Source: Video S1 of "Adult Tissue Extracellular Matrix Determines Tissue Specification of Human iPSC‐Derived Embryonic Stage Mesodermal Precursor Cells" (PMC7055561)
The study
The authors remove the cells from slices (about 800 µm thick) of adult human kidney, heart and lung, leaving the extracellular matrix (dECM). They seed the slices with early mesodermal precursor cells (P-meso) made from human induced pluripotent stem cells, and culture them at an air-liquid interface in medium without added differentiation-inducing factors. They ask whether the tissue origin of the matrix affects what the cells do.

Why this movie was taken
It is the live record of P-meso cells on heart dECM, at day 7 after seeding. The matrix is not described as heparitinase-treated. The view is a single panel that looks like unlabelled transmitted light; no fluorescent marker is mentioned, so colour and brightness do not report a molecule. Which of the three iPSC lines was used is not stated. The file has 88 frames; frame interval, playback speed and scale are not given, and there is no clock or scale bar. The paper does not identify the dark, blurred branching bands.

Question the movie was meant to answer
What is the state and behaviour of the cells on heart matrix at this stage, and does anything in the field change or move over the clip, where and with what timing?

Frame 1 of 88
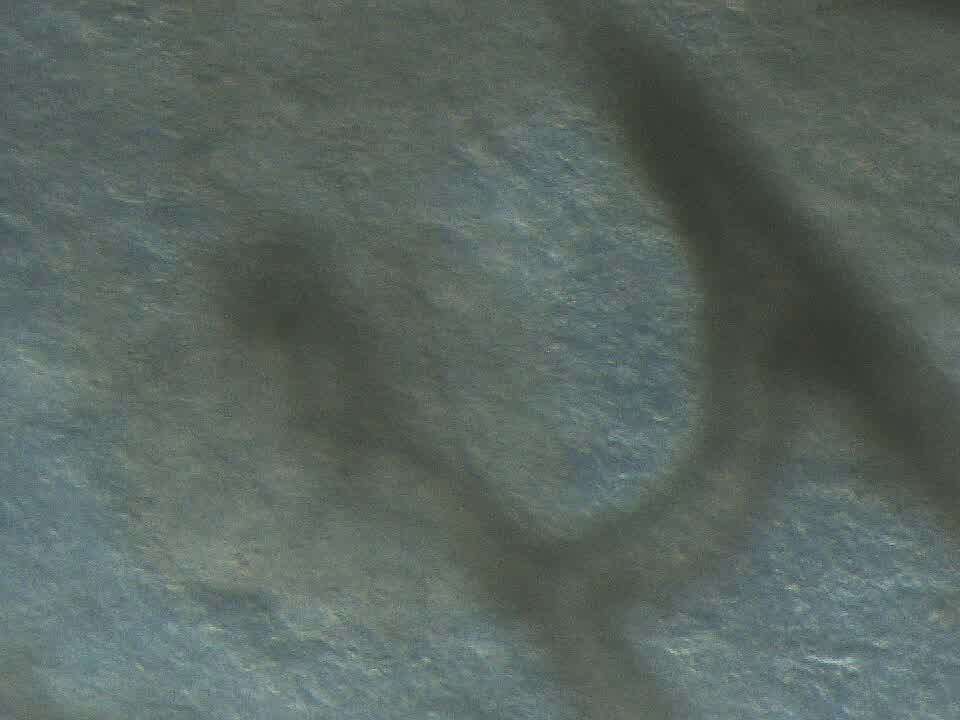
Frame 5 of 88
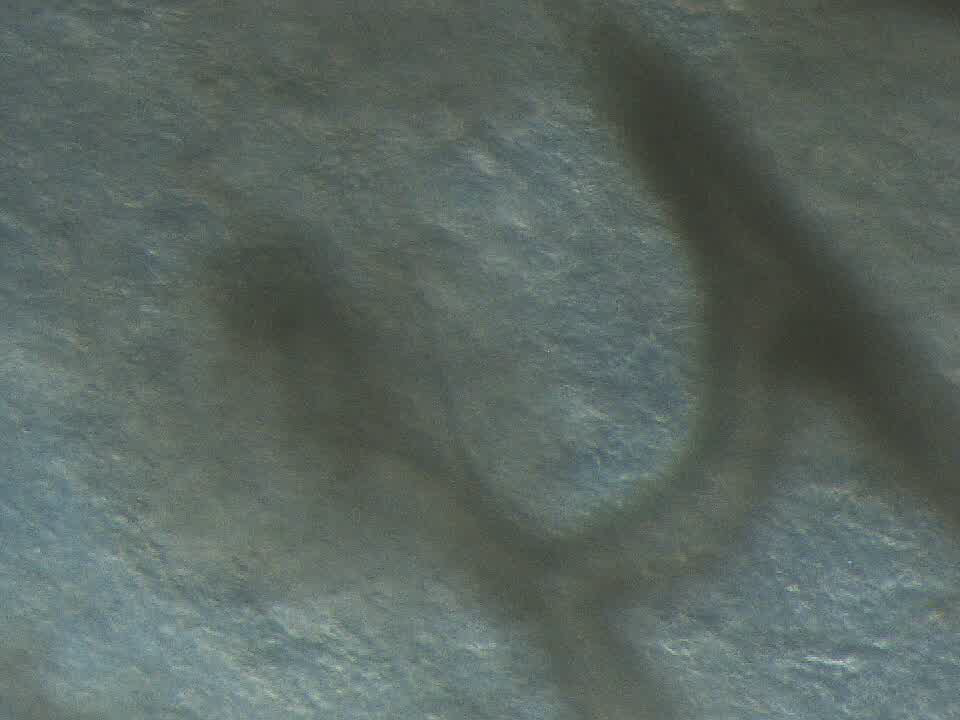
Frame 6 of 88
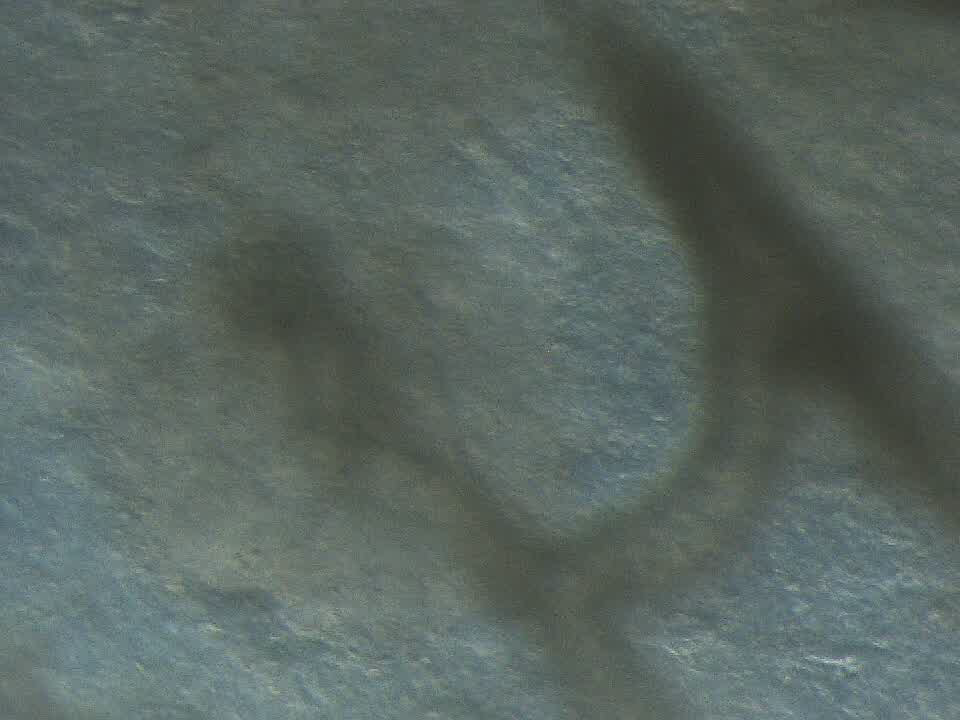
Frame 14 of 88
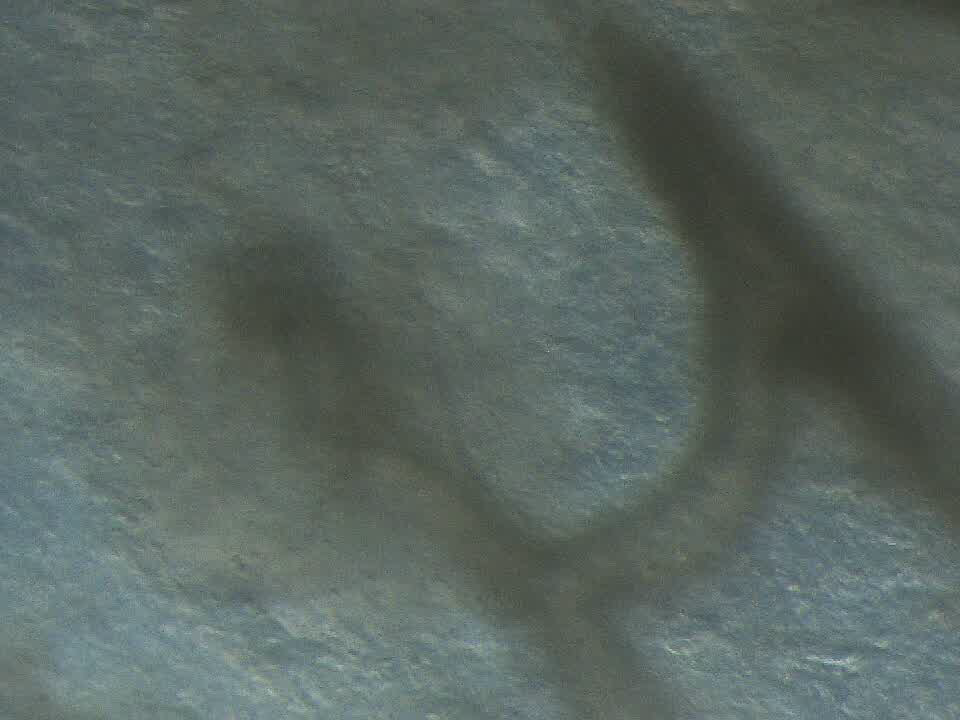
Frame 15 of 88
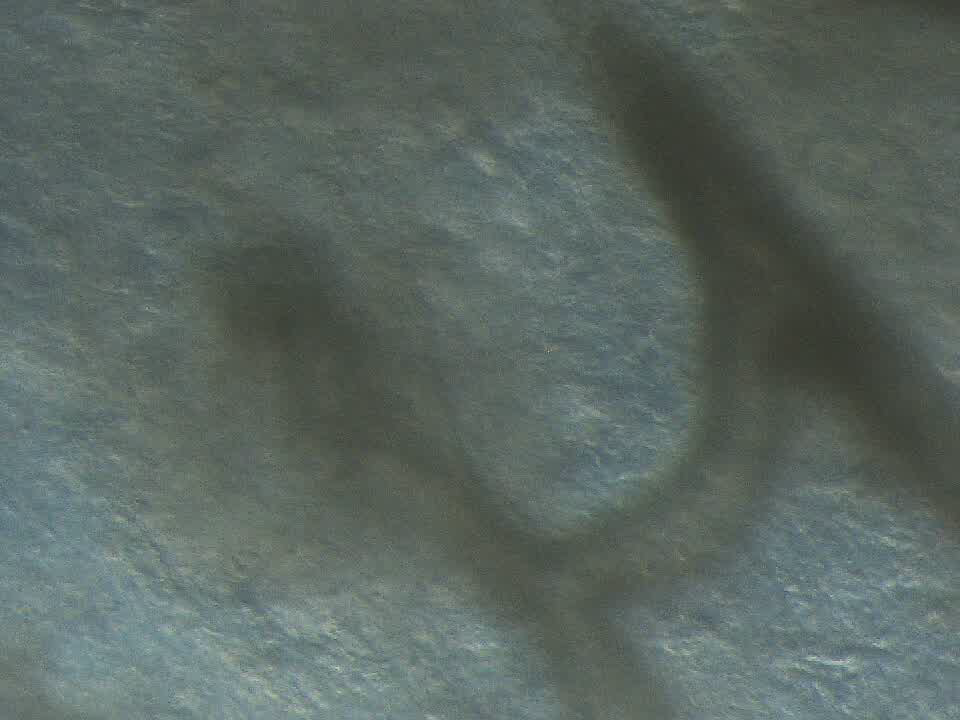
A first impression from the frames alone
Day-7 tissue twitches six times as one mechanically coupled sheet, without visible stimulation. Seen: six deformations near frames 5, 14, 31, 48, 68 and 84 share one form. The fold flattens, oblique texture sharpens and slides away from the loop, and in the completed beats everything returns. Rise takes about two frames and recovery three to four, with rest between. Established: iPSC-derived cardiomyocytes beat spontaneously, and basal medium supplies no added differentiation-inducing factor here. Inference: mesodermal precursors have produced enough coupled contractile cells to move a whole matrix sheet by day 7. Cardiomyocyte-like cells are the best reading, but phasic smooth muscle is not excluded, and one heart slice cannot show that the heart matrix caused this.

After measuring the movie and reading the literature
Heart-matrix tissue beats, as the paper reports
In this one film, human stem-cell-derived tissue on cell-free heart matrix makes six twitches at day 7 (five in continuous footage, one cut by a jump after frame 5), which is the beating the authors already report.

The filmed tissue beats: all six listed twitches are there, five in continuous footage. Those five half-rise at frames 13.9, 30.6, 47.7, 67.4 and 83.1, last 4.5-4.9 frames at half height, and have nearly identical displacement maps (correlation 0.98-0.99), about ten times the motion at rest. The fold below the left band moves most, down and left, in every one.

The cause could not be tested here. There is no film of unseeded, kidney or lung matrix, no myosin block, and no staining of this field. What is seen is motion; that cardiomyocytes drive it is inferred, mainly from the paper: heart-matrix condensates carry cardiac troponin, alpha-actinin and sarcomeric myosin at day 7 (Fig S3) and cardiac transcripts (Fig 4). Stage movement cannot give 6 px in one place and about 1 px in another. Smooth muscle is unlikely but was not stained for.

Three details of the first reading need correcting. Frame 5 is deformed and frame 6 is at rest, the largest jump in the film, and the next beat follows after 9.5 frames instead of 16-20: probably a splice or dropped frames. The last beat is cut by the end, leaving four complete. Recovery is slower than stated. And the sheet is not in phase: in 5 of 5 beats, three right-hand patches move left 1.2-2.1 frames after the fold, while patches artificially moved in time with the fold measure -0.6 to +0.2.

That last point is narrower than it sounds. Inside the loop the first movement starts together with the fold, and only the leftward phase is late; the lower-right patch moves too little to time; and plain image difference proved biased and cannot serve as independent support. Two regions contracting in order is possible, but one region pulling passive matrix is at least as likely.

The main claim is the paper's own: condensates 'started to beat' by day 7, citing this video, with a legend naming beating cardiomyocytes, cardiac markers not detected on kidney or lung matrix (Fig S4) and no beating after heparitinase. Elsewhere, already cardiac progenitors in inductive conditions beat similarly with or without heart ECM (PMC6197956), so this one film cannot show that heart matrix is required. Regional timing within spontaneous beats is known in iPSC-cardiomyocyte sheets (PMC7511828). What remains new is a phase pattern in one field of one slice. I score it low.

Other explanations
1. Stage, medium or focus movement: below 3%. Displacement is about 6 px at the fold and about 1 px lower right, with different directions and times; whole-frame shift is at most about 0.65 px.
2. Looped or duplicated footage: not supported. No identical frames (minimum pair difference 3.47) and intervals vary. A splice or dropped frames does explain the jump after frame 5.
3. Phasic smooth muscle: about 4%. The film does not exclude it and no smooth-muscle marker is in the antibody list; day-7 sarcomeric markers favour cardiomyocytes.
4. For the late leftward phase on the right: separate or sequentially active regions about 35%; one source pulling passive, viscoelastic matrix, or a turning tissue, about 55%; measurement bias about 10%, made unlikely for three right-hand patches by the synchronous control. Near-simultaneous start inside the loop favours mechanical pull over simple conduction delay. Divergence maps did not locate the active regions.

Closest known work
PMC7055561 (source, opened): the same beating in the same movie, unquantified.
PMC7511828 (opened): motion vectors of iPSC-cardiomyocyte sheets; spontaneous contraction starts from multiple sites while excitation spreads from one region, and the central region may be passively stretched. Same: regional phases within a spontaneous beat. Different: a prepared cardiomyocyte monolayer on electrodes, not cells that differentiated on a dECM slice.
PMC6197956 (opened): iPSC cardiac progenitors on human heart ECM coatings beat at day 5; rates did not differ significantly from fibronectin or no coating (authors call it underpowered). Different: already cardiac progenitors, under cardiomyocyte differentiation conditions, on coated plates.
PMC3984432, PMC5754453 (abstracts only): label-free video analysis of beating iPSC-cardiomyocytes.
Left as new: only the regional phase pattern in this one field and the film's jump after frame 5.

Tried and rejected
Rigid drift or stage shake. Duplicated frames. Six evenly spaced complete beats: rejected, frame 5 is cut and the last is unfinished. In-phase sheet motion: rejected. Image-difference delay as independent proof of a right-hand lag, used in my first draft: withdrawn, because a synchronous control gives similar rise delays and the inside-loop patch shows none. Lower-right lag: not measurable. Divergence maps: inconclusive. Rate and conduction speed: no scale. Checks ended in script errors and were redone in 14 and 29. Literature searches 12, 13, 15, 16, 18, 26, 30 listed no other paper with beating progenitors on decellularised human heart slices in non-inductive medium; titles and abstract openings only.

